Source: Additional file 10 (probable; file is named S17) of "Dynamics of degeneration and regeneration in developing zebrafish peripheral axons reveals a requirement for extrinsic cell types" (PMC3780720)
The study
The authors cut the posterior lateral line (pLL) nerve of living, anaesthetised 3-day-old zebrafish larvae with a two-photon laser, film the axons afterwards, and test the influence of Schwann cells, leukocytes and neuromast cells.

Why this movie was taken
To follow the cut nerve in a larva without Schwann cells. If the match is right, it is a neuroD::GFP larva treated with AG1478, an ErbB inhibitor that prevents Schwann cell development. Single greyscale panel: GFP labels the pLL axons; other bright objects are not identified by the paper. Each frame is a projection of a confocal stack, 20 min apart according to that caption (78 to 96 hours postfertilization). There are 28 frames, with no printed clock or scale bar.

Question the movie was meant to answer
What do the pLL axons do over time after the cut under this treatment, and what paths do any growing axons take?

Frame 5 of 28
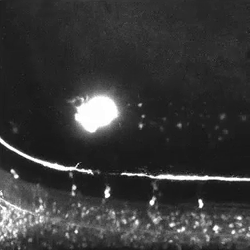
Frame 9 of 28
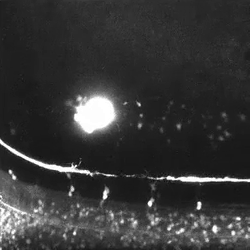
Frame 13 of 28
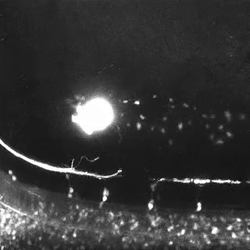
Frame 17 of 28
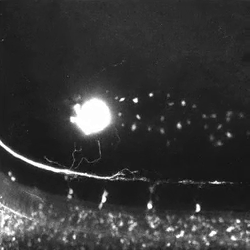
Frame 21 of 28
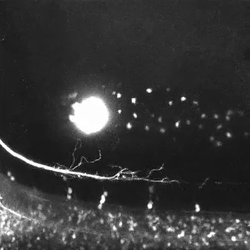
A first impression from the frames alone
Off-path sprouts repeatedly leave the shaft at one fixed spot beside a labelled cell, well behind the cut tip. Seen: the first side sprout (frame 4) leaves the intact-looking shaft within a few micrometres of a small round labelled cell that was there from frame 1, clearly headward of the cut end. The neighbouring ventral sprout, the headward sprout (frames 14-20), a dorsal tuft (from about frame 16) and probably the base of the dorsal sprout (frames 23-28) cluster at the same place. Most of the shaft nearby stays bare; the main exceptions are the headmost ventral sprout of frames 23-28 and the arch near the old cut. Inference: the spot could be a branching hotspot set by the cell, by a segment boundary, by hidden laser damage, or by the true ends of some axons that died back inside the bundle. Sprouting at one fixed locus suggests local permissiveness as well as a general lack of Schwann-cell confinement.

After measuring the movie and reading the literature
Cut nerve resprouts just behind its visible tip
In one fish larva with a cut sensory nerve, several stray axons emerged from one short stretch about 20-30 micrometres behind the cut end; the closeness to the cut, rather than the small labelled cell nearby, is the likelier reason, though this was not tested directly.

The cause of the hotspot is untested: it needs single labelled axons and ablation of the nearby cell, neither available here. The supporting brightness step also failed to repeat in the other movies.

What is seen: in this one larva, 4 of 6 side sprouts behind the stump end arise from one short stretch. The first appears in frame 4 at x=76, a second at x=72-75 from about frame 8-9, then a headward fibre and a small dorsal tuft; a fifth leaves at x=62, and the sixth, running to ganglion 2, has an unclear base. Half of the pixel columns at x=70-79 carry ventral off-shaft signal, against none at x=20-39 or 90-99.

Two details change its meaning. The spot is only 20-30 micrometres behind the stump end. And the labelled cell lies across the shaft, 8-16 micrometres headward of the ventral sprouts. The shaft also dims by about 25-40% at the sprout bases in frames 7-18, even with those bases masked; the step travelled there from x about 53-59 in frames 2-3. Axons that died back farther and regrew inside the bundle would look like this. But the first sprout appears 2-4 frames before the step arrives, and swelling would look similar.

Other movies favour distance from the cut over a labelled cell. A copper-like larva has a fixed tuft 20-40 micrometres behind the tip, away from the nearest ganglion. A normally regenerating larva has a few ventral strays 0-30 micrometres behind the tip and none opposite a comparable cell, though an unresolved process hugs that cell. A severely misrouting larva sprouts along most of its visible stump. So strays lie near the cut in 3 of 3, a discrete node in 1 of 3, ventral sprouting beside a cell in 0 of 3, and the step at the sprouting place in 0 of 3.

The paper shows early die-back and reports erratic growth without Schwann cells or after copper, without mapping origins. Its Fig. 6B shows several exits, and its control Fig. 7D has strays at the old stump. Later work describes discrete exits beside neuromasts and poor fasciculation at injuries, a different setting. Captions are scrambled, and the clear ganglia, absent in Fig. 6B, leave the drug treatment unproven. Verdict: ordinary sprouting close to a cut, staggered ends being one plausible cause; the cell is probably a bystander.

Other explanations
1) Collateral branches from a damaged or swollen zone near the cut, axons being continuous to the tip: about 30% (part of the 75% above). For: sprout precedes the step; same distance rule. Against: nothing decisive; needs single-axon labelling.
2) Permissive spot at the labelled cell or segmental ganglion-nerve crossing: about 15%. For: nearly the same level; a later fibre does reach and pass ganglion 2. Against: opposite side, farther tailward; other3's node is away from a ganglion; other2's comparable cell has no ventral sprouts opposite it, although a thin process hugs that cell and is unresolved. One larva, one ganglion; no ablation or marker.
3) Loss of Schwann-cell confinement with random exits: about 8% as the whole account. Fig. 6B and other11 show spread exits, but here x=20-39 and 90-99 stay bare ventrally.
4) Drift, focus or projection artefact: about 2%; drift up to about 17 px in frame 1, removed by registration.

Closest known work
Nearest: PMC3780720 (source, opened): same off-path regeneration without Schwann cells or after copper; origins not mapped.
PMC12848573 (passages opened; Roy & Hudspeth): regenerating axons leave the bundle at specific points beside neuromasts; col18a1a mutants branch at wrong sites. Same: discrete exits. Differs: Schwann cells present, exits along the regrown nerve, not behind the stump.
PMC4214607 (passages opened; Ceci 2014): Schwann cells needed for direction and fasciculation; minor defasciculation at the injury gap.
PMC4457030 (passages opened; Xiao 2015): axons misrouted without Schwann cells, often defasciculated over the injury.
PMC6008306: search abstract only; pioneer and follower axons.
Left as new: only a description, in one larva, that stray origins cluster 20-30 um behind the tip with a matching calibre step.

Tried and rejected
Cell as cause: disfavoured on side, offset and other movies, not excluded. Drift: removed by registration. Step as a by-product of bright sprout bases: rejected, masking leaves the ratio unchanged. Step as a general marker of the sprouting place: failed in 3 of 3 other movies. Even spread: not so here, but other11 has strays along most of the visible stump, about 0-55 px behind the tip. other4 has an old branch and labelled clusters of unknown history, not counted. other1 is a single axon regrowing from its tip without visible side sprouts, so it does not test a bundle. other7, other8 and other9 do not show regeneration. Searches on sprouting behind a lesion and ErbB effects on ganglia gave nothing closer.

